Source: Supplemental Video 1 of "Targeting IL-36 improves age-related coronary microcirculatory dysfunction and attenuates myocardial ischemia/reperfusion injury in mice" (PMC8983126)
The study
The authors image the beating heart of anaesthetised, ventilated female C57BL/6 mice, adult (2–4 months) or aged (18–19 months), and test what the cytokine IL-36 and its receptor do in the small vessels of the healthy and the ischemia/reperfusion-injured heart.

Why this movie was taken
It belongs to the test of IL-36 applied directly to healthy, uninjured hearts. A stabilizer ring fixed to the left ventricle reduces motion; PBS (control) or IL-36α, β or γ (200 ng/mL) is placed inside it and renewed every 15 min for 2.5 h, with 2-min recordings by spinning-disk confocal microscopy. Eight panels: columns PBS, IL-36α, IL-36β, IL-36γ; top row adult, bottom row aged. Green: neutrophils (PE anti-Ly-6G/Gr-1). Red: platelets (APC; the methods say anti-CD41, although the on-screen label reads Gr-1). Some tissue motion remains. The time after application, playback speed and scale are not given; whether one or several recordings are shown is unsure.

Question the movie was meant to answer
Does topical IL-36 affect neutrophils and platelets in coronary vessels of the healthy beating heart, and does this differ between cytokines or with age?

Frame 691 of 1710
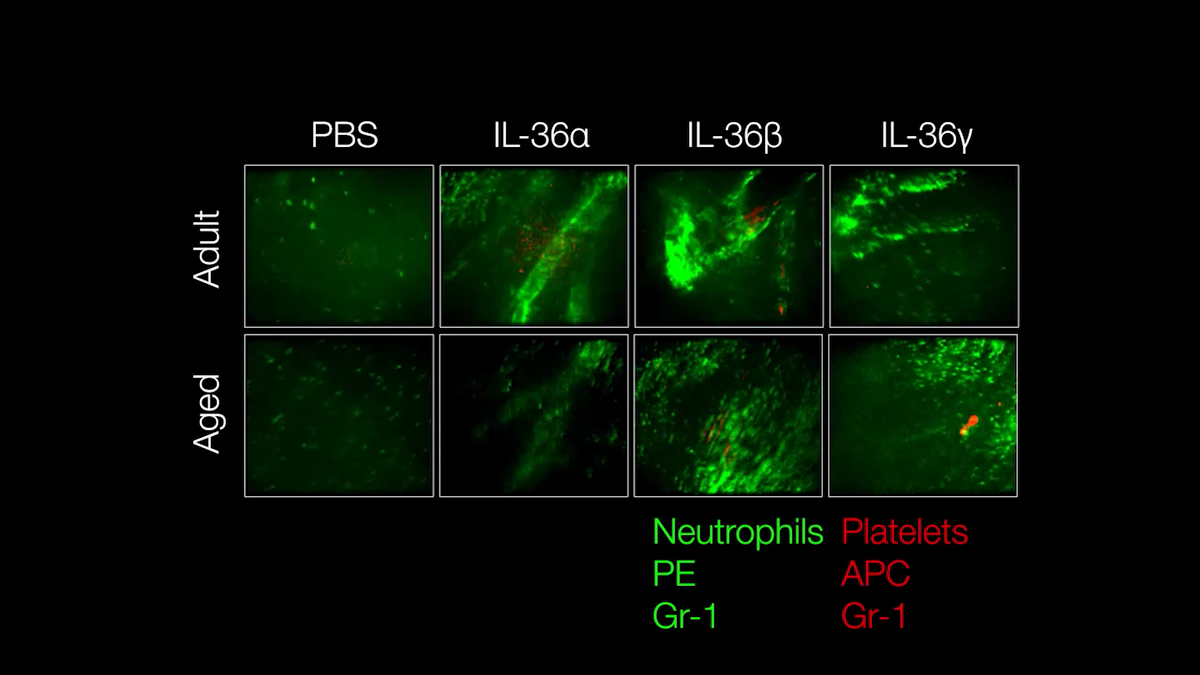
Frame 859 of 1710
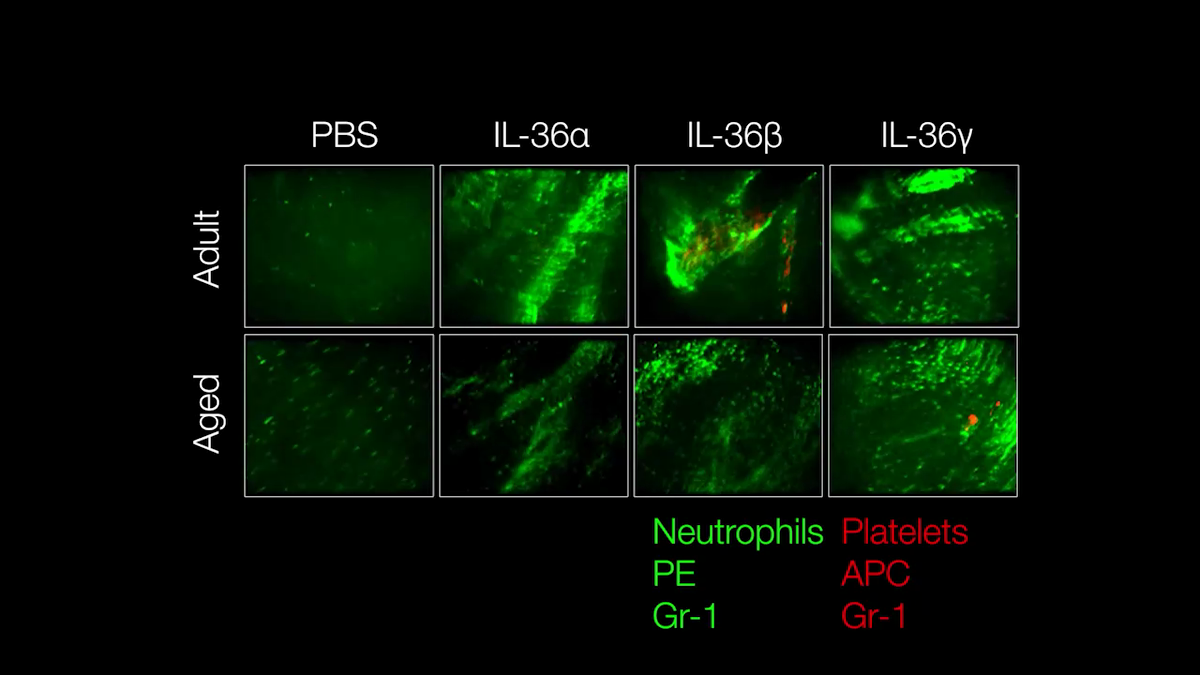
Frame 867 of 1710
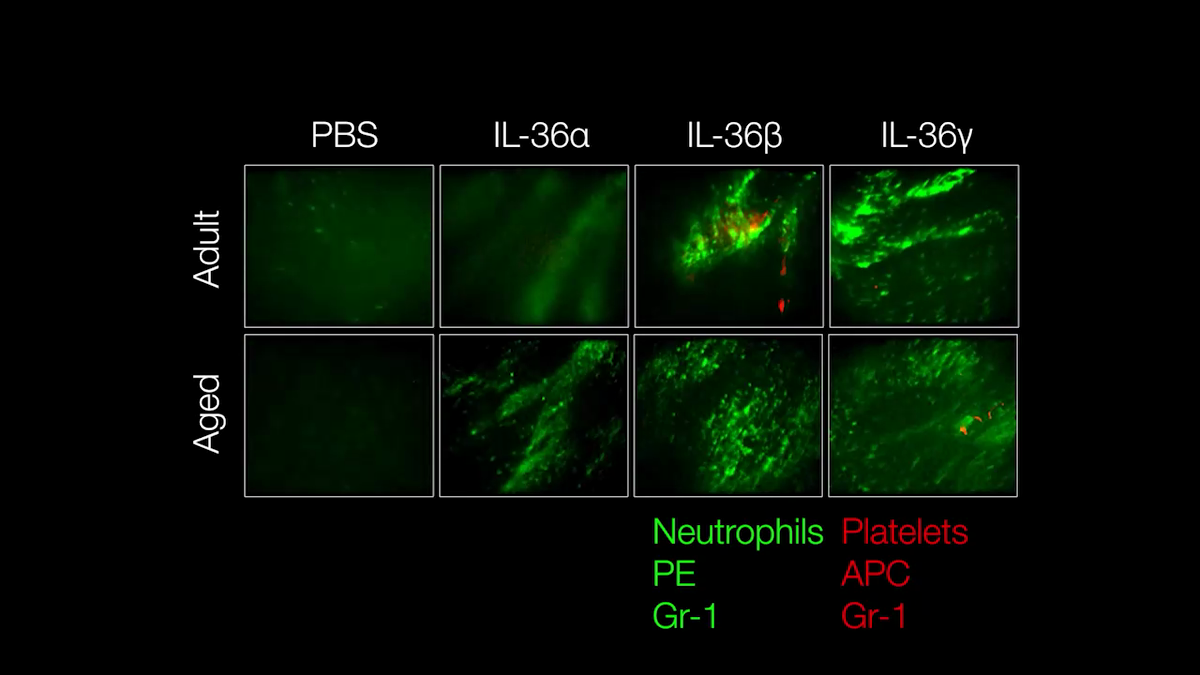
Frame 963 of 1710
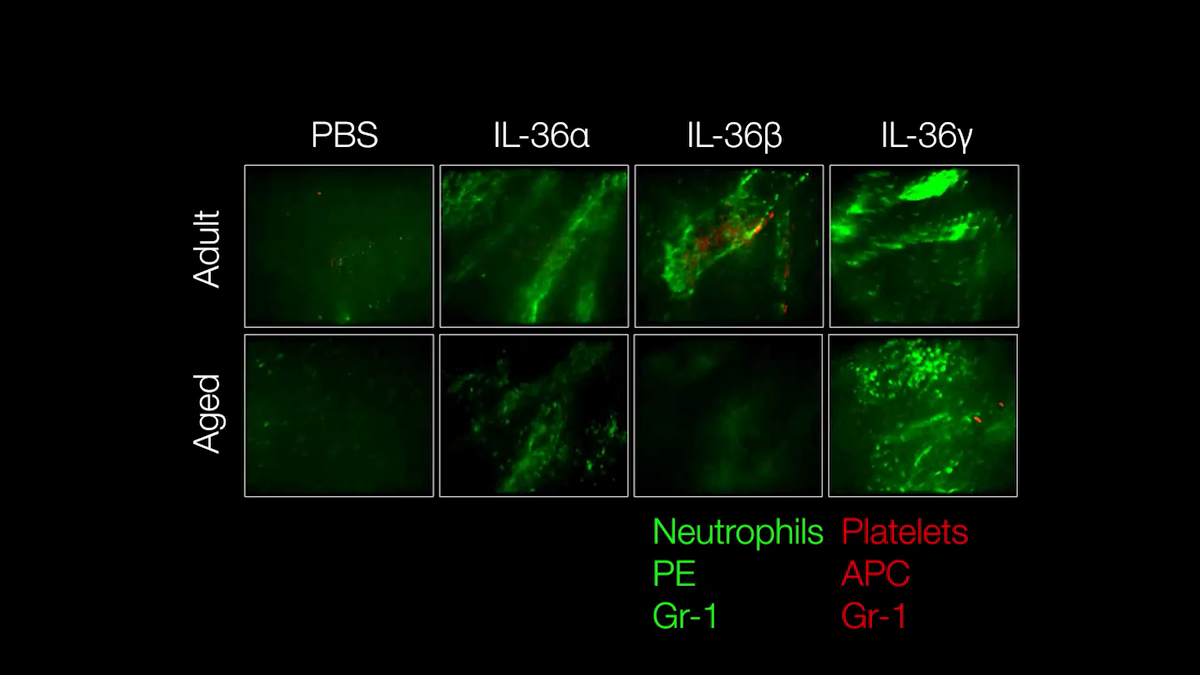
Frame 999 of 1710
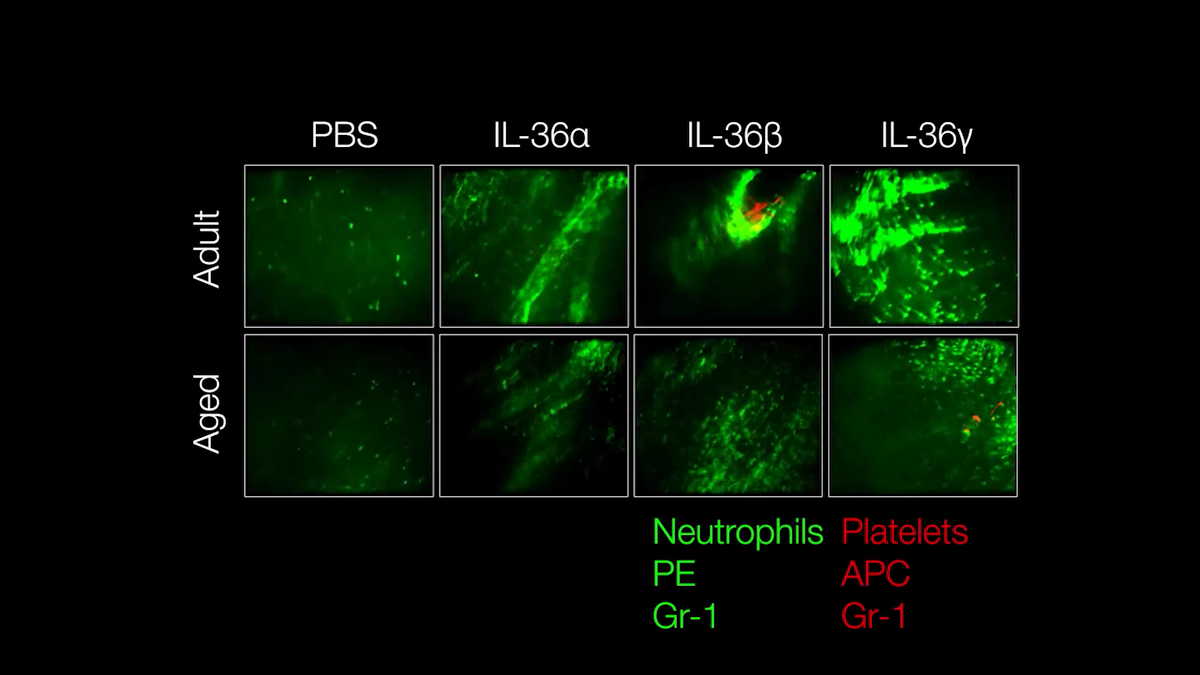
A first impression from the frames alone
Platelet-rich interior enclosed by a neutrophil-rich margin in an uninjured vessel. Seen: at 658, 1011, 1109 and 1147 a platelet patch fills the space between neutrophil borders with few neutrophils over it. At 695, 867 and 1071 the two interleave. Inference: wall-adherent neutrophils may border or anchor a luminal platelet deposit in a vessel that had no injury. The notes cite capillaries as the main microthrombus site in injured hearts, so a deposit in a broad vessel would be unusual. Wall motion sampling different depths, or channels captured at slightly different moments, could exaggerate the separation.

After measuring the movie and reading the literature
Platelet core inside neutrophil rim: mostly chance pairing
In one heart's recording the neutrophil and platelet images shown together carry no detectable information about each other, so frames with a platelet core inside a neutrophil rim appear about as often as chance pairing predicts and do not show how a clot is built.

First, what could not be tested. Whether platelets lie inside a lumen bordered by wall neutrophils needs gated depth stacks with a vessel label. None exist for this vessel, and the evidence is one vessel in one heart in a looped clip.

The first reader saw platelets filling the middle of a broad vessel with neutrophils at the edges in some frames, and both mixed in others. Both looks are on screen: of 168 frames with a measurable platelet patch, 46 are core-like and 53 overlapping. Frame 1147 is a copy of 229.

The look carries little meaning if the two colours do not show the same moment. Shuffling platelet images against neutrophil images gives core-like frames at 24.5 +/- 2.4%, against 27.4% seen (p = 0.16), with no excess in any of nine threshold settings. The neutrophil image predicts nothing about the platelet image (R2 -0.001), while each channel predicts its own other half at 0.77 and 0.69.

Several results limit this. Simulations show the test would miss coupling in about a fifth of frames, and sometimes in 30%. Without bleed correction, red predicts green at 0.10. Weak same-frame coupling appears in PBS and adult IL-36-gamma panels and shrinks with stronger correction; colour mixing in the video could cause it, since green lettering itself contains red, but optical bleed is not excluded. The paper says the cells were imaged 'simultaneously'. Why the channels are uncoupled is therefore untested; one camera and removal of blurred frames make sequential capture or re-pairing plausible.

Green alone alternates between a rim and a honeycomb sheet, which I infer to be lumen and wall sections.

Averages do not depend on pairing. Red lies within the neutrophil outline, without a general rim: 3 of 11 profiles dip. A notch at the upper-right fork persists in both halves, but it is equally common with red there (104 of 140) and without (124 of 166), and its depth falls from 45 to 13 with a narrower window. It may be a pocket, a fork gap or a depth difference.

The paper already reports platelet aggregates in neutrophil-clustered medium vessels. Figure 5A shows this field mixed, and Figure 5F shows red beside green without a rim. Video 2 shows no core in 16 of 16 frames viewed of its packed vessel.

Verdict: deposit probably real and reported; frame-level architecture in this panel mostly chance; anchoring untested.

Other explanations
1. Luminal platelet deposit bordered by wall neutrophils: about 15% for a local version at the fork. For: averaged notch, both halves. Against: the notch is as common without red (124/166) as with it (104/140), 8 of 11 cross-profiles lack a dip over 10, and mean red and green maps correlate +0.18. Anchoring by neutrophils is wholly untested.
2. Platelets in another vessel above or below: about 20%, not excluded. For: the channels move independently; patch centroid SD 23 and 18 px. In Fig 5F, outermost adult IL-36-beta layer, a red sheet lies beside, and apparently at a different level from, the solid green mass; not identified as this vessel. Against: red lies within the green outline in averages; authors place aggregates in such vessels.
3. Noise or bleed-through as the source of the red patch: under 5%. Stable red map; in this panel even saturated green has median red only 8-16.
4. Deposit growing during the clip: not supported; the clip loops.
5. True simultaneous capture with a real alternation of architecture: about 5%. Against: no coupling in linear, neighbour, Mantel or state tests.

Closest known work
Nearest: PMC8983126 (source; passages and figures opened): same field, platelet aggregates in neutrophil-clustered medium vessels of uninjured hearts. Left over as new: only an unproven neutrophil-poor pocket at one fork.
PMC12158858 (passages opened): topical IL-36-gamma raises adherent neutrophils and platelet aggregates in healthy beating hearts; no architecture in passages read.
PMC10518412 (passages opened): after injury, microthrombi mainly in capillaries, not generally in larger vessels.
PMC6803816 (passages opened twice): same imaging method, 25-35 um depth, residual motion; channel timing not found.
PMC13186908 (passages opened): neutrophils in medium vessels after injury; no platelet core in passages read.
PMC5946029 (passages opened): platelet signal normalised to adherent neutrophils in TNF-inflamed cremaster venules; different bed and stimulus.

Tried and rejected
Core-rim as a time sequence: the clip loops. Fixed channel lag up to 3 kept frames: nothing beyond r = 0.015 at +3; finer lags untestable. Non-linear coupling: none by neighbours or Mantel. Changing thresholds (9 settings): no excess of core frames. Right-hand vertical vessel as a second example: red and green peak together on average. My first wording, that the notch was robust, is withdrawn: its size depends on the window (45 or 13). The statement that low-red coupling is 'probably bleed' is narrowed to 'not settled'. Literature searches for neutrophil-platelet thrombosis on intact endothelium gave no closer match.

